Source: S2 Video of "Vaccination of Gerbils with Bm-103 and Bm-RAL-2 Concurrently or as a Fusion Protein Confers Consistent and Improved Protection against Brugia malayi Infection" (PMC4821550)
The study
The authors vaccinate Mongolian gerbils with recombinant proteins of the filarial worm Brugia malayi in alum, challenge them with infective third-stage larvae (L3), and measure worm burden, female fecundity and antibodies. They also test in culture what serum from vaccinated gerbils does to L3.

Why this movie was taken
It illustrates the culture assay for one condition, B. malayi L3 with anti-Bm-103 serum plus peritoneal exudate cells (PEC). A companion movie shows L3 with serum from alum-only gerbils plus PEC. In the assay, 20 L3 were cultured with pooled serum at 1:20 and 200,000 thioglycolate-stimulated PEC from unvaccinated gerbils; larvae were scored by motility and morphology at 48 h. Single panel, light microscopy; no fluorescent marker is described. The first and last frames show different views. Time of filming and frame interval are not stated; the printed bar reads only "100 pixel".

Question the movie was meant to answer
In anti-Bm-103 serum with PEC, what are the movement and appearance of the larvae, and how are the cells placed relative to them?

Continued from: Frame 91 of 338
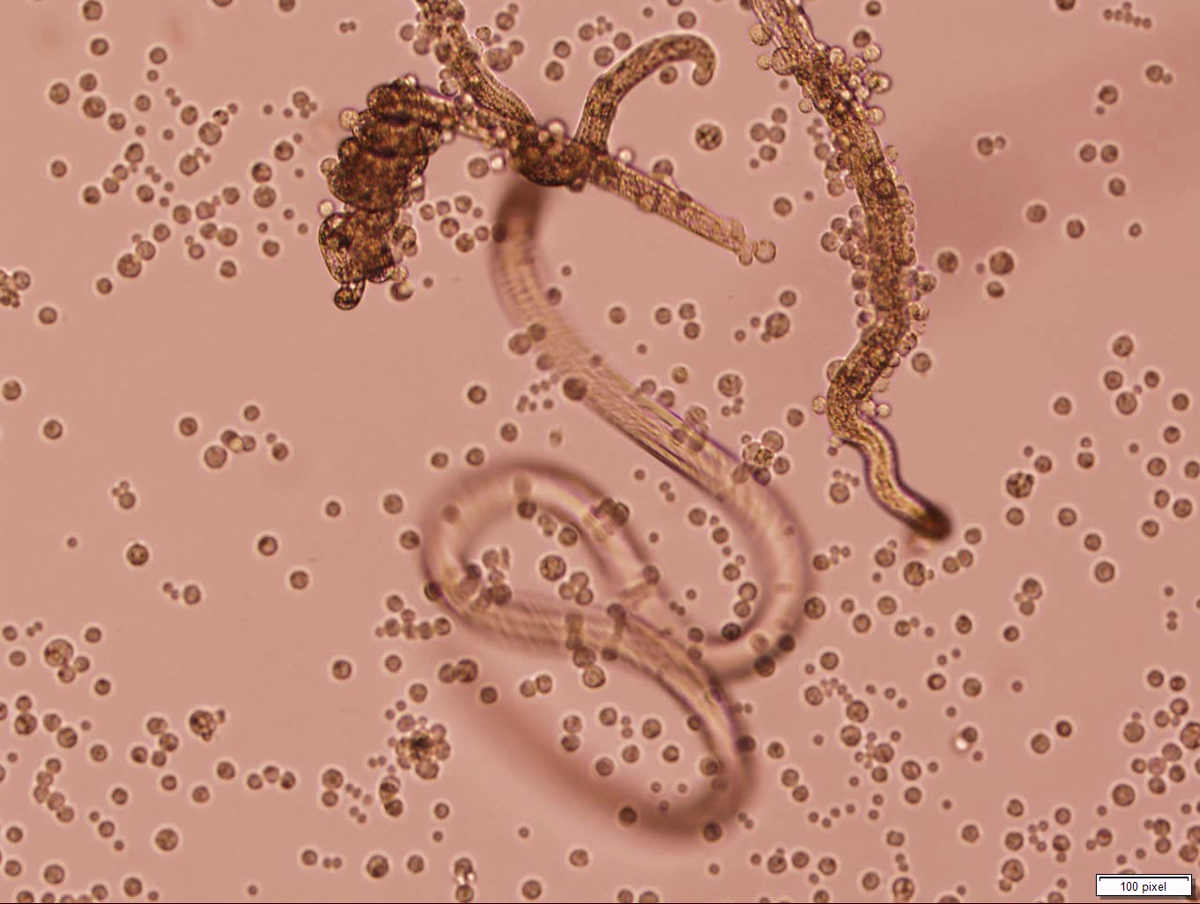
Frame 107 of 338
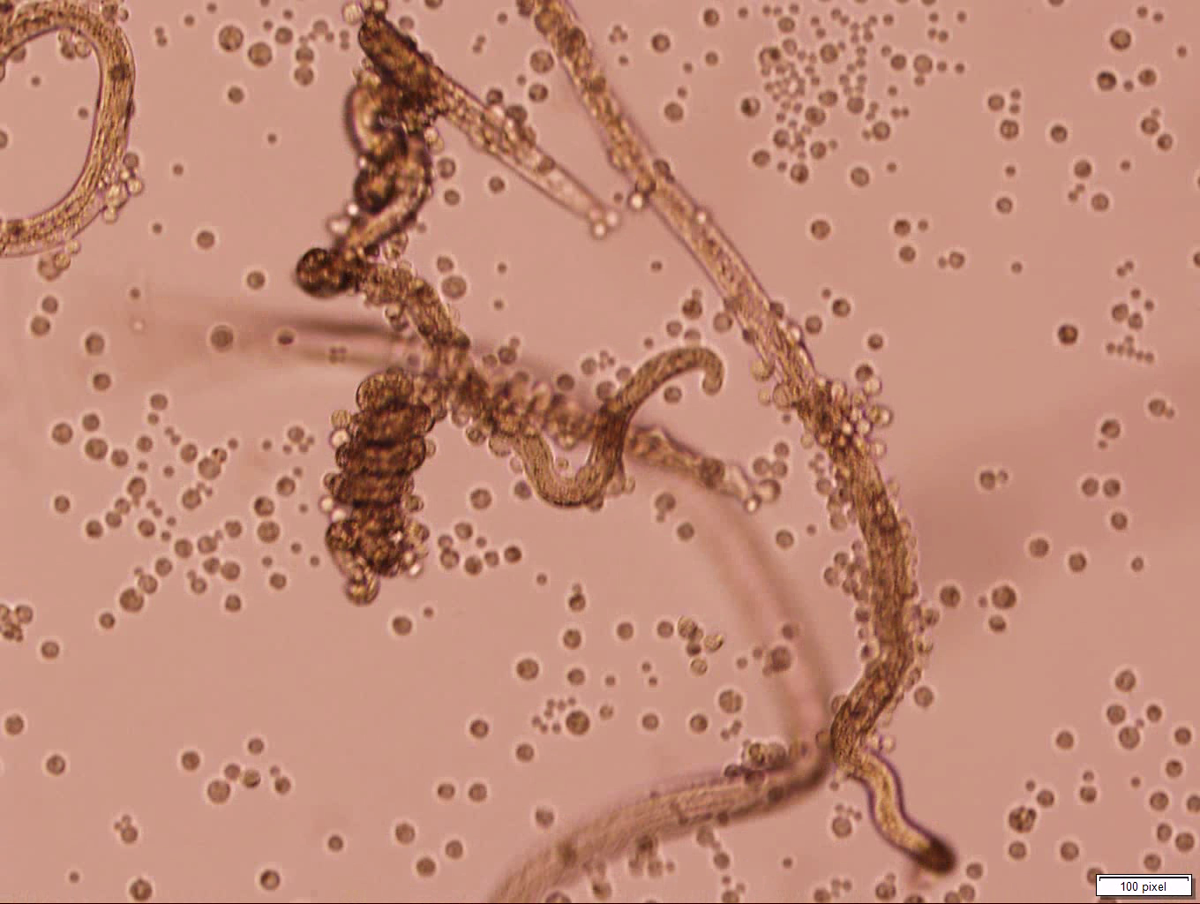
The smooth larva turns a deep bend into a forceful thrust, which shows that its muscles and turgor can still drive work against an obstacle. It first doubles its front part back beside the tangle, then straightens it into a stiff arm that slides across the crumpled and kinked bodies and emerges beyond them with a tapered end bearing no obvious PEC. That end then swings sideways while the trailing bend reaches the long coated larva.

As the arm pushes through, the narrow segment swings well away from its old position relative to the floor cells, the crumpled body shifts with it, and a U-shaped bend is uncovered in the hooked part. The dark crossing was therefore largely overlap. The timing again fits passive levering, and PEC remain on the displaced bodies.

The view also shifts to a twisted upper region, a pale tapering end with sparse PEC, and another curved larva with a small cell cluster on its flank. Adhesion thus varies widely, though motility of these newly seen parts cannot yet be judged.

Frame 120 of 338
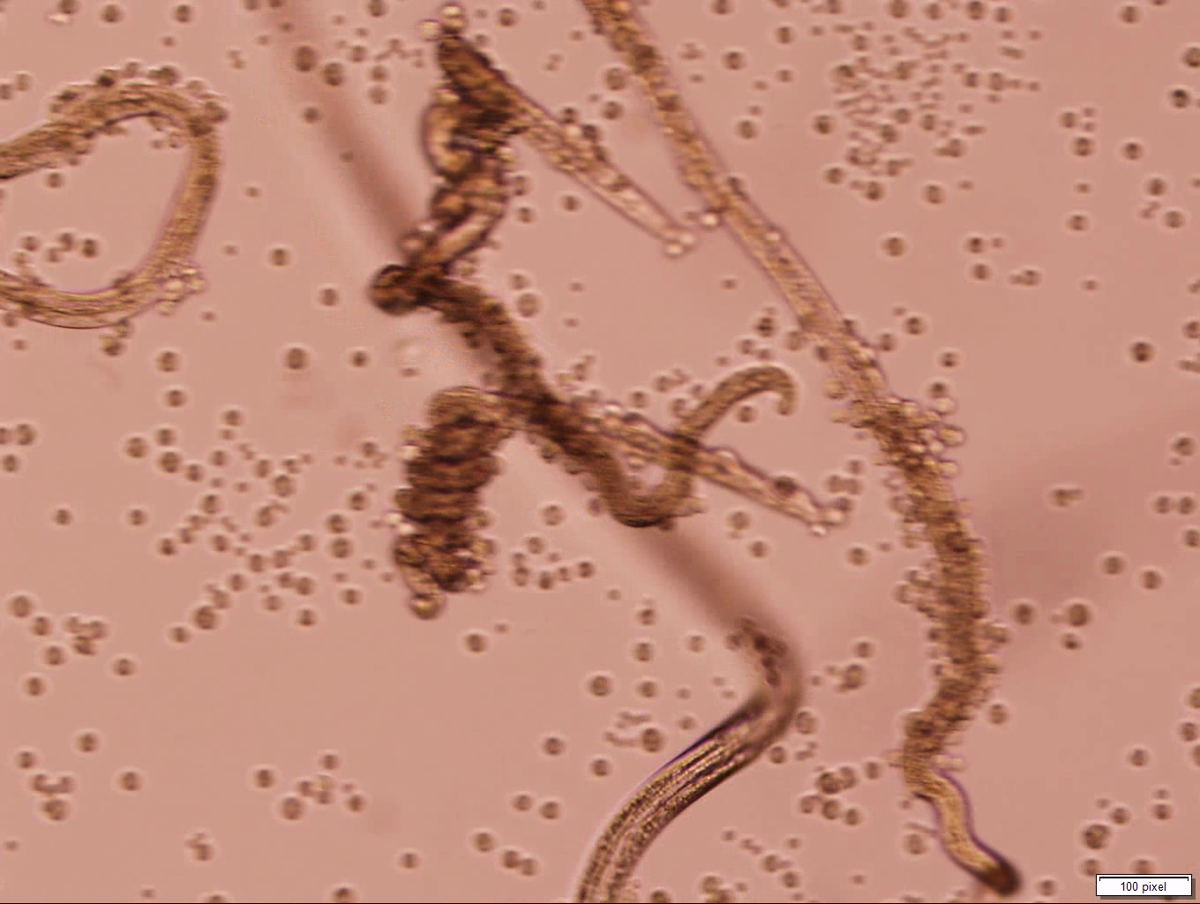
The smooth larva swings its stiff front arm through a wide arc while a sharp bend holds behind it, so muscle and turgor still support whole-body movement. The arm first sweeps toward the curved larva, dips back, then swings fast into a steep diagonal as the rear pivots and draws away from the long coated larva. The dots at the rear bend match a cell cluster already on the floor there, so they are probably not attached PEC.

The curved larva blurs as the arm crosses it, then settles in a new position relative to the tangle and floor cells. Its loop keeps much the same shape and its flank cells stay on, so a passive push by the arm is likelier than its own bending, though its motility remains unproven.

The tangle barely responds this time, although the blurred arm lies across it, so the arm is probably passing at another depth. Neither the tangled bodies nor the long coated larva bends or visibly loses its PEC.

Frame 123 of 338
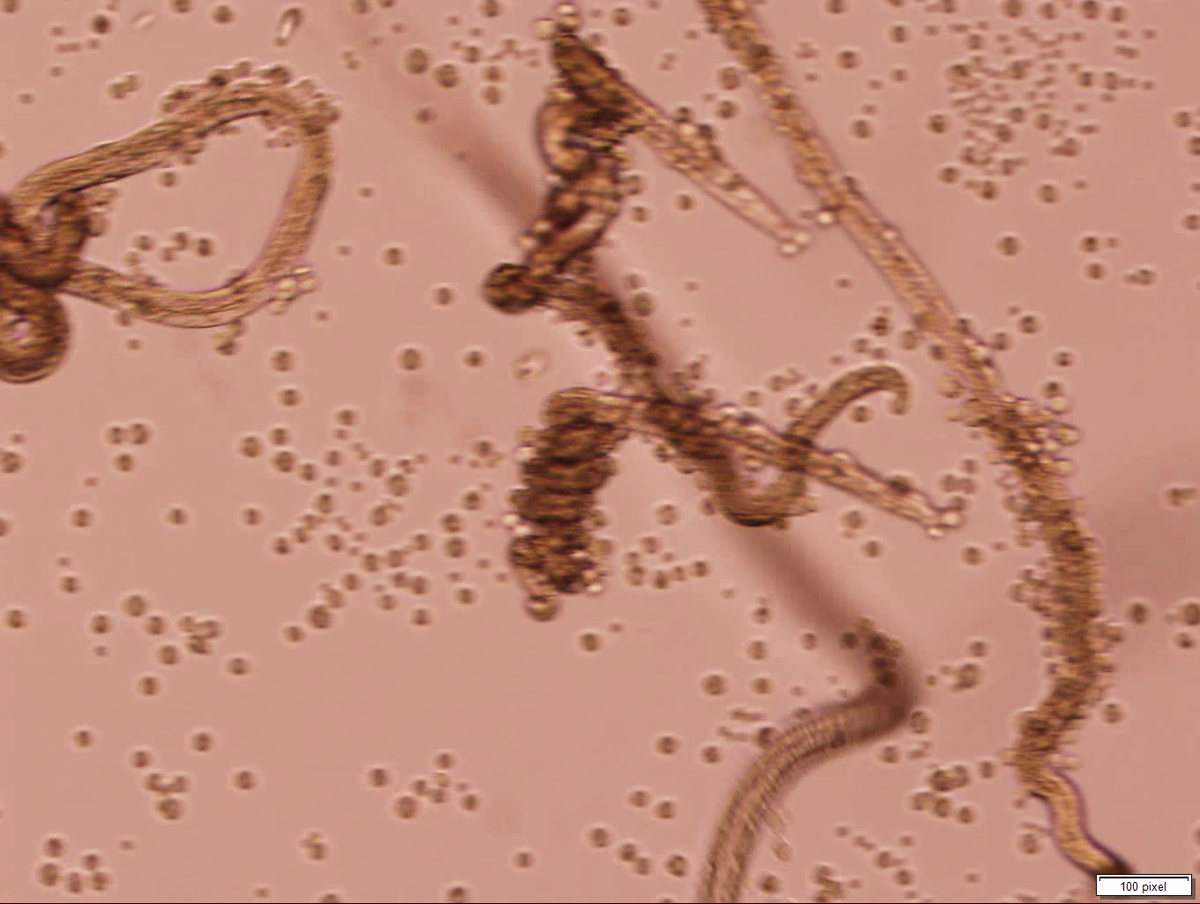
The smooth larva makes a quick flexion and partial return, so its body muscle still contracts and relaxes in rapid succession. Its rear bend sharpens as the trailing body swings more upright and the front arm sweeps under or over the pleated body; then the bend opens and the arm moves back. The tapered end briefly comes into focus without obvious PEC, then is lost again, so the larva is also moving through depth. The cells at the rear bend stay with the floor pattern as the body shifts, supporting the view that they are not attached.

The hooked, coated body pales when the arm moves aside and darkens when it returns, so this darkening is overlap, not tissue change. It and the pleated body keep their shapes and PEC.

The shifting view shows both arms of the curved larva running into a dark, tightly coiled knot. Its loop, lined with PEC, holds its shape and place relative to the tangle now that the arm is clear, which favours the earlier passive push. Stillness over so few frames does not prove paralysis.

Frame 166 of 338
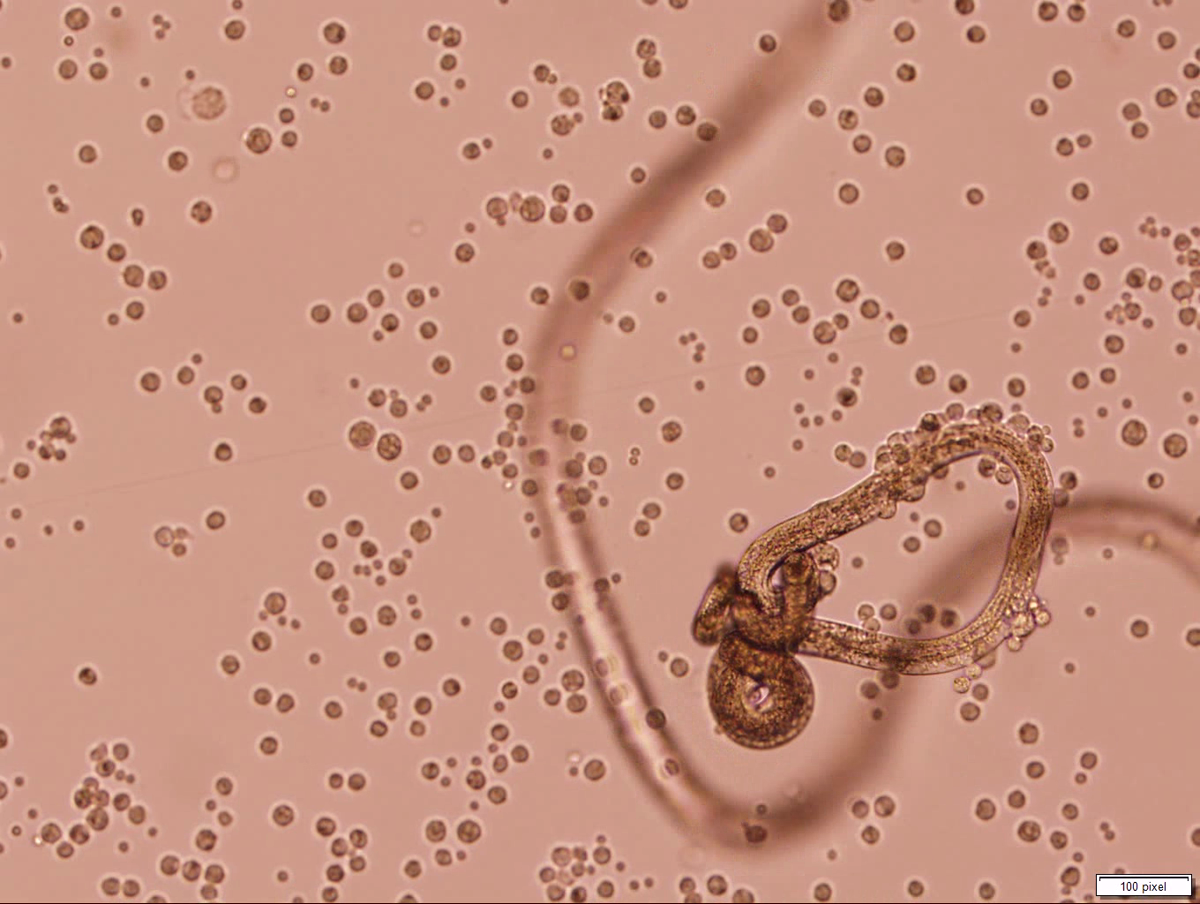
The knotted larva shows no bending of its own while its neighbour keeps thrashing, so loss of movement does not require a full PEC crust. Its loop and tight coil keep the same shape throughout and rock by only a fraction of a body width, which strengthens the earlier reading that it was pushed passively. Sharper focus shows coarse granular contents inside a smooth, rounded outline, suggesting disturbed tissue within an intact cuticle. Like the pleated larva, it is wound tightly on itself; spastic contraction could lock such a coil, but so could paralysis after entanglement.

PEC sit in patches on the loop's shoulder and outer corner, where they were before, while the exposed coil looks almost bare. This persistence suggests firm, local adhesion, perhaps where antigen or damaged surface is exposed.

The smooth larva first sweeps beneath the tangle, and before the tangle leaves view it shifts the pleated body by about a body width and the kinked one by less, both without bending. It then folds sharply, sweeps across the loop and opens into a broad U around the knot. The loop shows no deformation, so the body probably passes at another depth. Sharp cells seen through its blurred body are on the floor, not attached.

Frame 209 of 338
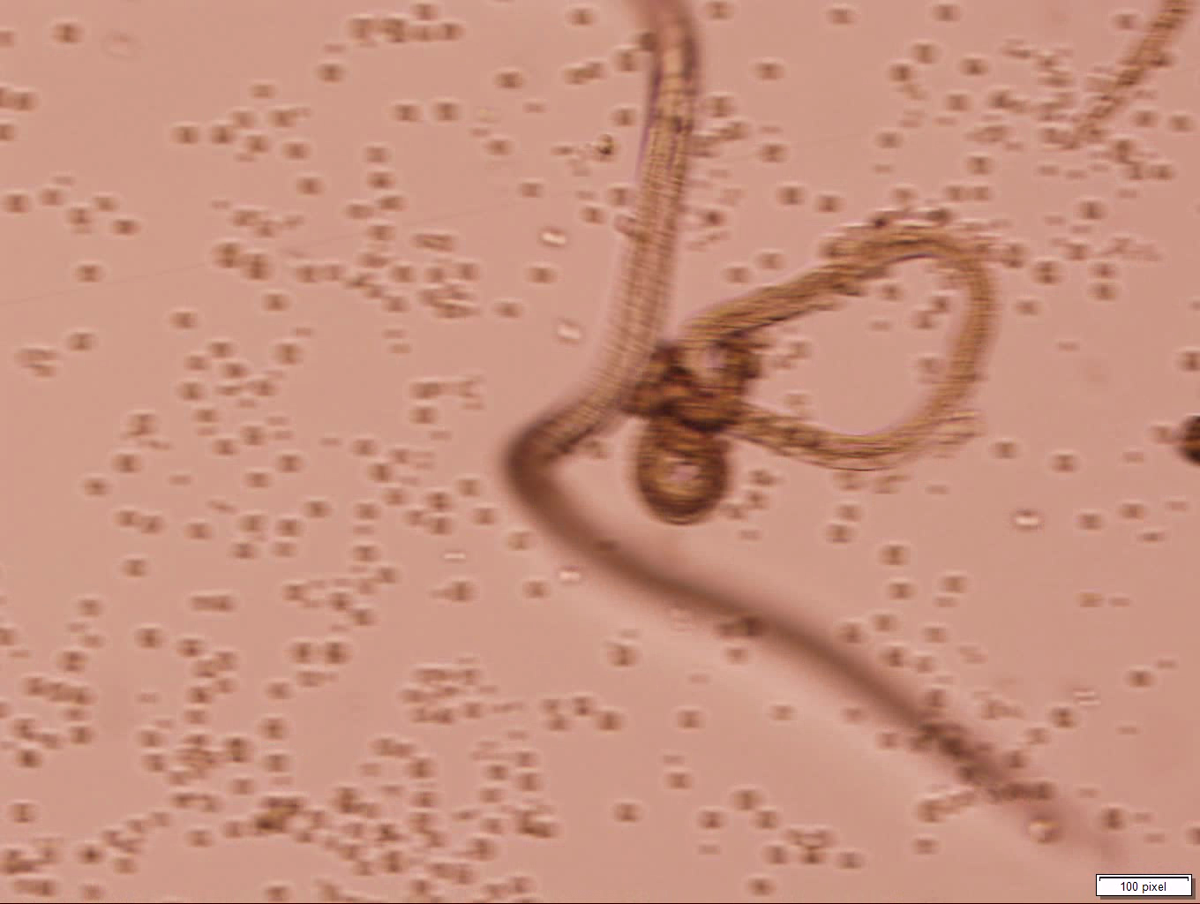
The smooth larva draws its broad U into a tight hairpin against the knot, then opens it again, so its muscles still generate and release strong local curvature. The hairpin closes first while the trailing arm still crosses the loop. That arm then swings clear beneath the coil, and the fold relaxes into an obtuse bend with a long, nearly straight stretch beyond. Recovery without a lasting kink again implies intact turgor and cuticle recoil. Lengthwise internal structure and an even outline appear where the front arm sharpens. Cells overlie the far stretch at the end, but attachment cannot be separated from overlap there.

As the hairpin closes, the front arm comes up against the knotted larva and the knot slides away from it, by roughly one and a half body widths relative to the floor cells. Loop and coil keep their shape as they go, so this is a passive shove at the same depth, not renewed motility. The body therefore moves over the floor rather than being anchored to it. PEC stay on the same shoulder and corner, with no visible build-up on the exposed coil. Patchy adhesion therefore looks stable over this interval, not actively spreading. The remaining larger displacements are movement of the view.

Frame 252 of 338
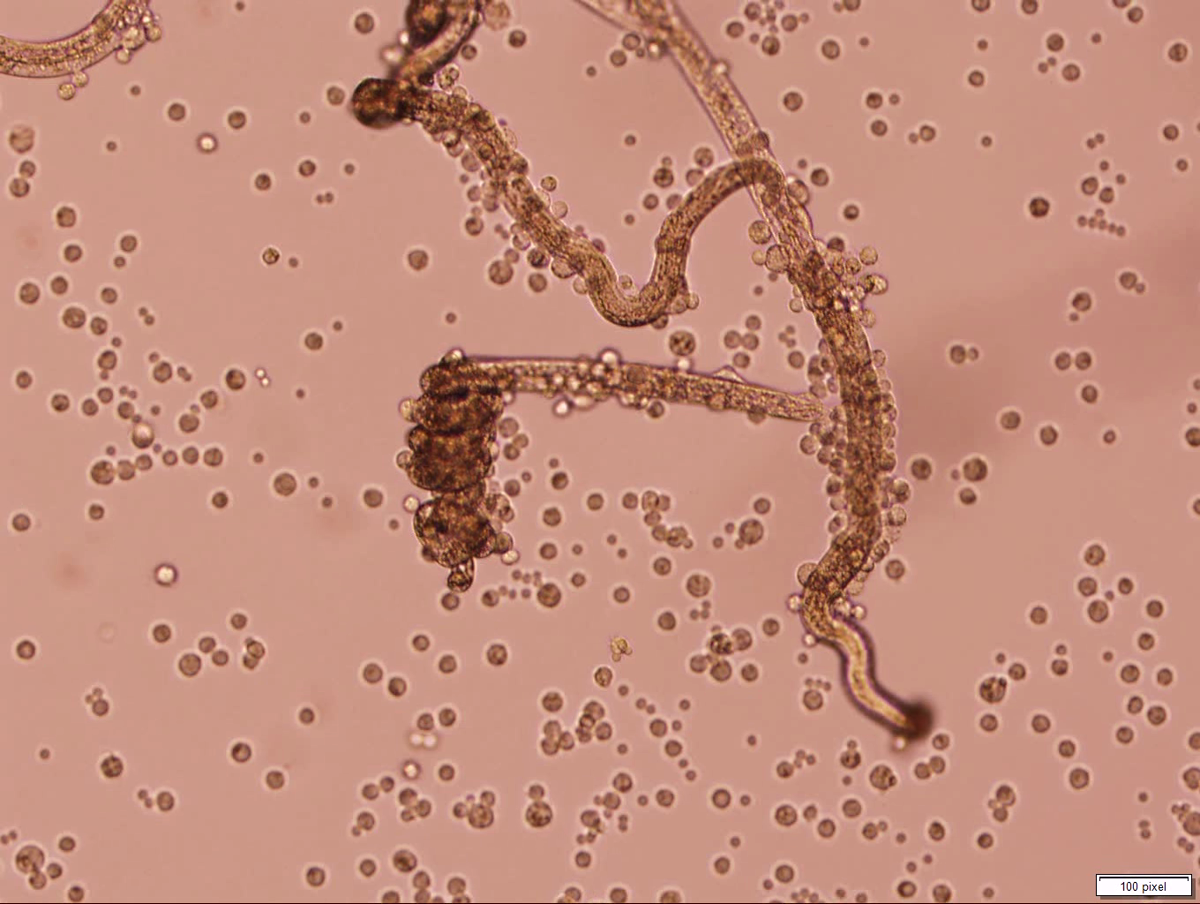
The pleated, kinked and long coated larvae stay immobile once nothing pushes them, the cleanest evidence so far that their earlier shifts were passive. The smooth larva is still active at first: its fold opens and sharpens again and its trailing arm whips beneath the knotted larva's loop, before the view leaves it. When the tangle returns to view it has already been rearranged. The kinked larva's hook and the pale tip now lie against or across the long coated larva, and the pleated body lies well away from the U-bend, several body widths from its old place. Their bends are kept, so they were probably dragged while out of view. From then on these three bodies move only with the floor cells. The knotted larva's loop holds its shape but rocks slightly, probably nudged from beyond the edge of the view, though movement of its own is not excluded.

Sharper focus shows round PEC of mixed sizes standing out in profile along the bodies, so these are truly attached and probably of several cell types. They stay rounded, without obvious flattening. Density varies: crowded on the long coated larva's middle, patchy on the narrow segment and nearly absent from the wavy end. Coarse granular contents fill the coated bodies, consistent with tissue degeneration.

The narrow segment now lies clear of the U-bend, so the entanglement I inferred earlier was not a permanent knot. Stillness suggests paralysis or death, but does not show that PEC caused it.

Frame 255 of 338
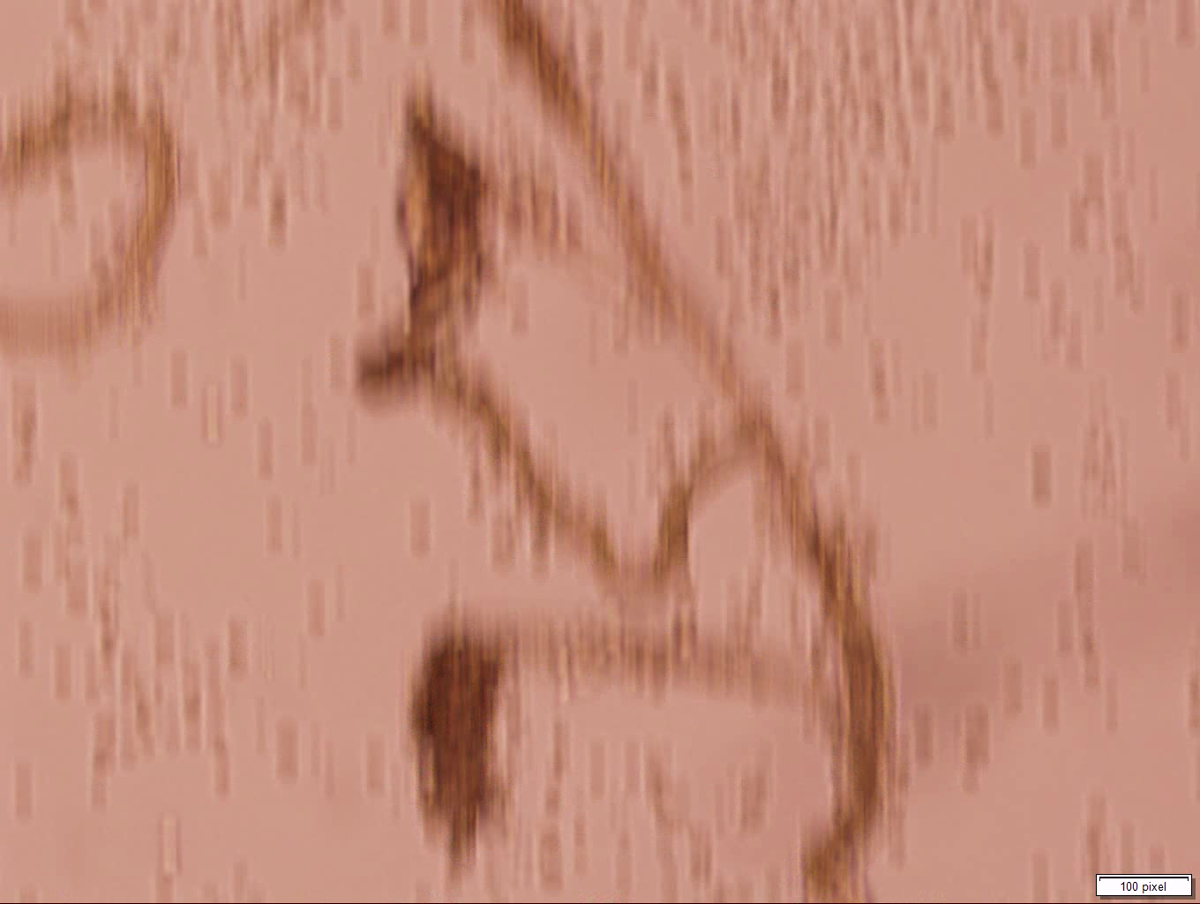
The coated larvae show no movement of their own in this interval. The pleated, kinked and long coated bodies, the knotted larva's loop and the free PEC all shift together by about the same amount as the view moves quickly, so the streaks are motion blur and not larval activity or cell migration. The U-bend, the hooked part and the angle of the narrow segment are all kept. Because no body visibly lags or swings relative to the floor cells, these larvae are probably settled on the dish, not floating, and are limp or rigid rather than actively bending.

The returning view again includes the kinked larva's dark, twisted upper region and more of the knotted larva's loop, whose curve still looks the same. Blur hides individual attached PEC, so their apparent loss is not detachment, and adhesion cannot be judged here. The smooth larva cannot be identified with confidence, so its motility is untested in these frames.

